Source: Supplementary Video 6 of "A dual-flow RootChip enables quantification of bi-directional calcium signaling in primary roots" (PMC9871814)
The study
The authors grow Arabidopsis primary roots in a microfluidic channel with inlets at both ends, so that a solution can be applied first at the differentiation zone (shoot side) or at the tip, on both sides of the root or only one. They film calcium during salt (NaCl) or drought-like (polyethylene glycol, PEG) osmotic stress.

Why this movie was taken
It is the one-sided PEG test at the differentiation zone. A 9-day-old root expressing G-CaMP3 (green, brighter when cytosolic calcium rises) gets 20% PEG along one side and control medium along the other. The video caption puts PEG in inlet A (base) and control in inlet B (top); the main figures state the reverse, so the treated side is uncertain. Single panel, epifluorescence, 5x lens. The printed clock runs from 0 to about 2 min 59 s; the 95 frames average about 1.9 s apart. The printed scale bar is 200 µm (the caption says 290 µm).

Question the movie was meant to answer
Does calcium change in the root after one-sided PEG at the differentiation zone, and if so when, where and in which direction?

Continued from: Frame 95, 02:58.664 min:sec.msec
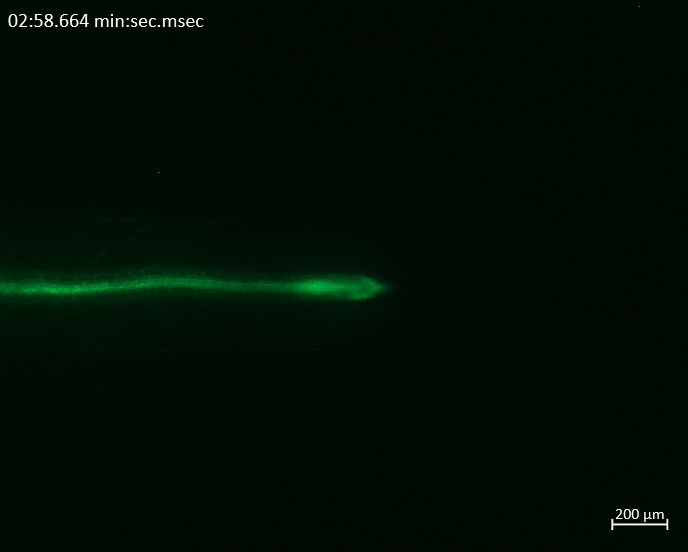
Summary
Root cells keep cytosolic calcium low by pumping it out. Dehydration by PEG probably opens calcium channels, as in other work on hyperosmotic shock, until pumps catch up. Here G-CaMP3 reported staggered rises. In the first 23 s the young elongating stele brightened by nearly 30%, and from about 15 s single root hairs lit up, on both flanks. From about 28 s outer cells on one flank of the differentiation zone brightened, forming a row about 0.6 mm long by 42 s. The signal then moved inward, from the outermost layer through the next to the stele's edge by about 55 s (2 to 3.5 µm/s), each layer fading after its turn. The cap responded on the same flank from about 45 s, spread toward the midline and apex by 1:40, and largely subsided by 2:03. From about 1:29 the differentiation-zone stele brightened in two streaks that joined; its peak then shifted shootward, so the bend end faded from about 1:56 while the older end rose past 2:26. Two outer cap spots brightened again from 2:11 and faded by 2:59. Entry and removal therefore seem to be balanced separately in each tissue, although shrinkage and focus could alter the signal.

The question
The movie answers in part. Calcium probably does change: first in root hairs (15 to 30 s), then in outer cells of one flank from about 28 s (row clear at 45.6 s), in the same flank's cap from 45 s (strong at 1:17.9), and in the older stele after 1:29 (2:28.3). Two directions are visible: inward across the responding flank, and later shootward along the stele, whose peak moves roughly 0.4 mm in about 35 s. No front links the outer-cell row to the cap, which probably responds to solution flowing past it. Cell bodies on the opposite flank never clearly respond, though some of its hairs do. In the study's other movies, a root in control medium shows no comparable burst, and PEG on both sides gives a slower rise that starts at the shootward end, spreads tipward and lasts to the end. This supports a response to PEG here, but conflicting accounts of the treated side and no visible PEG arrival leave the cause and the side unproven.

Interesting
1. The response crosses the flank from surface to stele edge in about 10 to 15 s. Calcium or ROS may relay from cell to cell, or the layers may dry in turn. Confidence is moderate to high for the order, low for the mechanism. Test: confocal sections with layer-specific sensors, with plasmodesmata or NADPH oxidases blocked.

2. The cap responds twice on one flank (45 s to about 2:03, then 2:11 to 2:59). Its cells may oscillate, or continuing water loss may reopen channels. Confidence is moderate for two rises, low for the cause. Test: longer recordings with a ratiometric sensor, a tracer dye in the PEG and a calcium-channel blocker.

3. The young elongating stele rises early, crosses its starting level at about 1:33 and ends about 20% below it, while the meristem beside it stays slightly above its own start and the older stele peaks progressively shootward. Bleaching does not explain this, since the meristem and the control root hold up; a slow tilt could. Confidence is moderate for the signal, low for a true fall in calcium. Test: repeat with a calcium-insensitive reference protein and optical sections.

